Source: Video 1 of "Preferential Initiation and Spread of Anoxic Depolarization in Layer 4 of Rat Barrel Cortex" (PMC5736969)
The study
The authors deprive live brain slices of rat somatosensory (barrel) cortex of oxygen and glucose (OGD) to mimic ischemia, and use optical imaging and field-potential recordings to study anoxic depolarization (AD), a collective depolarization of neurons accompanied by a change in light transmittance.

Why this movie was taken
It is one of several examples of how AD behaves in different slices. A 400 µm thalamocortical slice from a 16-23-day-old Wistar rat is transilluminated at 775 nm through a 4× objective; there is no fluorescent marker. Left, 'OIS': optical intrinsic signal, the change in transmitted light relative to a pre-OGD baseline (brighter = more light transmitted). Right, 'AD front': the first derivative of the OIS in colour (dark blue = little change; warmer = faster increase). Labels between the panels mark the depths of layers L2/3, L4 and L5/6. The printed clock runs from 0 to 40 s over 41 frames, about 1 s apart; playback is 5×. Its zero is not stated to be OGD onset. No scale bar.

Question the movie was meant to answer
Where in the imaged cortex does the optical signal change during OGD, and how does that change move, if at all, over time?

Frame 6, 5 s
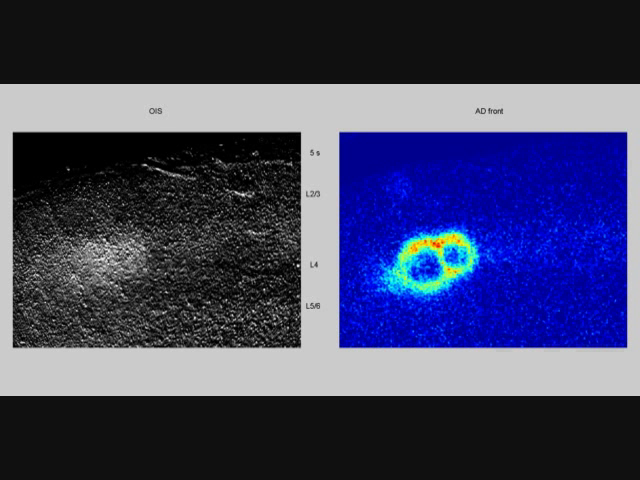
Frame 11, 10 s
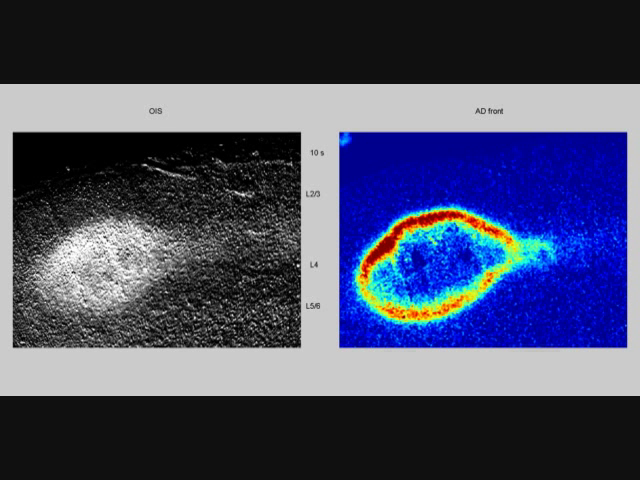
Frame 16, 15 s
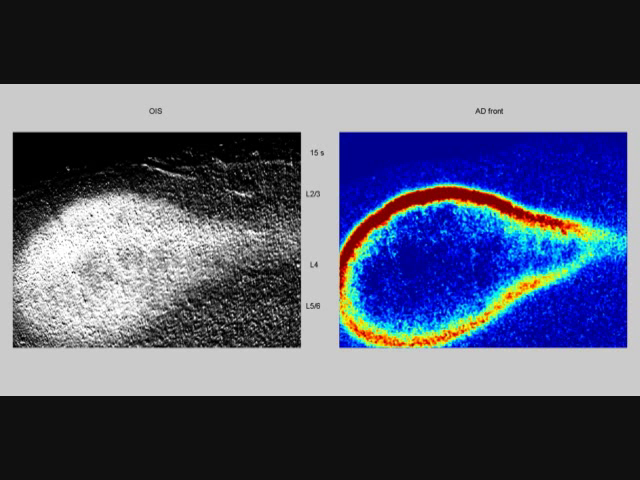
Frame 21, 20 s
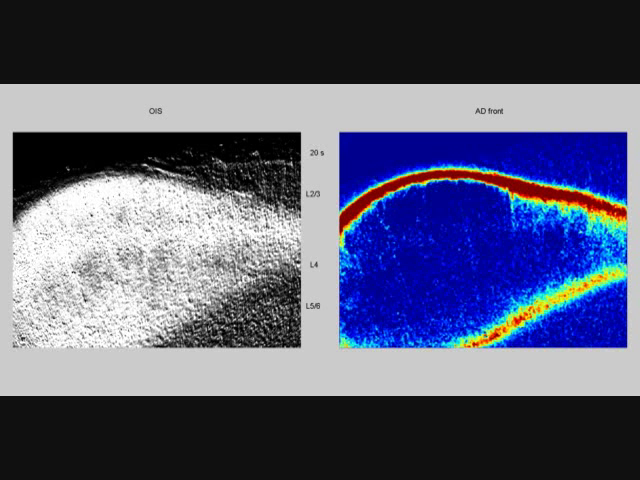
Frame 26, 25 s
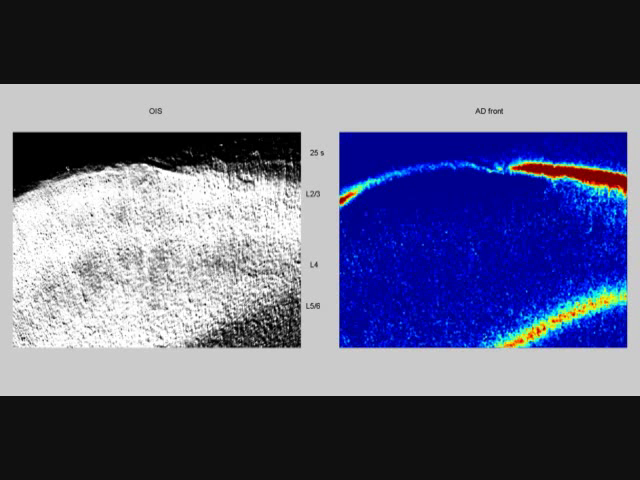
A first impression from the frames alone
Each ignition site seems to sit on its own barrel-like patch. By eye, the centres of the two small rings (frames 4-6) fall close to two neighbouring dim patches that become clear from about frame 21. The spacing and the tilt along the layer also match. If this holds, collapse may start inside individual barrels rather than at random points or in septa, with one barrel lagging its neighbour by about 1-2 s. Barrel cores have a dense thalamic input and high metabolic demand, so a barrel could act as the smallest ignition unit. That last step is inference. The notes treat the foci and the patches separately and never test whether they register.

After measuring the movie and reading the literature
"Single-barrel" collapse starts at two nearby spots
In one brain slice starved of oxygen and sugar, the collapse that the paper labels as starting in one whisker barrel starts at two spots about a second apart, each inside a different barrel-like patch, but other slices do not show that link and two spots are too few to prove it.

The tests that matter most are missing or weak. No stain of this slice exists, random points fit the patches as well in 5-9% of draws, and in the other movies none of five foci sits clearly inside a separable patch. What follows concerns one slice and two foci.

When cortex is starved of oxygen and glucose, its neurons depolarize together and the tissue brightens. The paper says this begins in layer 4, in "one or more barrels", and gives this movie as its single-barrel example.

Two rings are there. The first spot centres near (85,135) px; a separate peak appears at (116,128) in frame 3; both are closed hollow rings by frame 6. Their peaks are about 1.2 s apart. The ring edge moves at about 4.5 px/s, so the first focus would need about 7 s centre to centre, or 3-4 s from the edge of its early blob. Separate ignition is the better reading. Against it, the midpoint between the foci rises as early as the second focus, so one broad zone split by a strip is not excluded.

The panels register within a pixel and the patches are stable from frame 22. They look like barrels: the photograph of this slice shows pale blocks with dark strips about where the movie has bright ones (a check against; by eye). Patches that held no focus are just as dim, so ignition did not make them.

Both foci (2 of 2) lie inside different patches, at 0.62 and 0.39 of the way between strips. The fit is loose: focus 1 is about 65 µm off centre, the foci are 31 px apart against 40 px for the patches, they are not at the darkest points, and sliding the pair along the layer finds a darker position than the real one.

A discrete second focus near a first front recurs in 2 of 5 other movies (Videos 4 and 5), without a clear tie to patches.

The source paper already says barrels ignite the event and argues for metabolic demand. Its figure for this slice begins after the rings merged, and its 3 s contours hide the second start. What is left as new is small: this example has two starts. Why they start there is untested; searches found no barrel-resolved test.

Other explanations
1. One broad L4 ignition zone split into two rings by a slower or differently scattering strip at x about 102 (about 20%). For: diffuse L4 glow from frame 1; midpoint derivative above focus 2 in frames 2-4 and slope peak in the same frame. Against: a separate peak in frame 3 and two closed hollows in frames 5-7.
2. Two real foci at L4 points unrelated to barrels, which fall in different patches by chance (about 20%). For: chance tests 5-9%, darkness at the 33rd percentile, no clean register elsewhere. Against: both foci are mid-patch, phases 0.62 and 0.39.
3. The patches are made by the AD itself (about 5%). For: the r=0.71 with the pre-front profile may partly be static texture shared by all frames. Against: equally dim patches at x=38 and 147 had no focus; match to the DIC photo by eye.
4. Display or registration artefact (under 3%). Against: a check.
5. Fast spread from the first blob (about 10%). For: blob edge is only about 15 px from focus 2. Against: needs 3-4 s at the measured speed against 1.2 s.

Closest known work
PMC5736969 (source, opened; most of the Methods to Discussion read): nearest. Same: AD starts in one or more L4 barrels, metabolic explanation. Left as new: this example labelled single-barrel has two onsets about 1.2 s apart, and a first rough measure of focus-to-patch register.
PMC6305551 (opened, passages only): same preparation, swelling; passages read do not address ignition sites.
PMC10034194 (opened, passages only): same model, L4 neurons; barrels used to find L4.
PMC7643106, PMC8094470 (abstract openings only, not opened): OGD depolarization in slices; no barrel-resolved foci mentioned there.
Joshi & Andrew 2001 and Bogdanov 2016 are known only through the source's citations.

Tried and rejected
Patch darkness as a test: foci at the 33rd percentile, best pair shift -46 px. Matching spacing: 31 px against 40 px, so the reader's "spacing matches" is rejected. First-crossing arrival map unreliable, with holes in sub-threshold cores. Registration in Videos 2, 4, 5, 7: not shown. DIC comparison by eye only; figure pixels were not available to scripts. Two sub-minima inside ring 1: not pursued. A brief spot in Video 6 frame 5 did not grow in the frames shown, so not counted. Video 4's colour scale changes between frames, so its values are not comparable between frames. Staining of the same slice and a many-slice test cannot be run here.

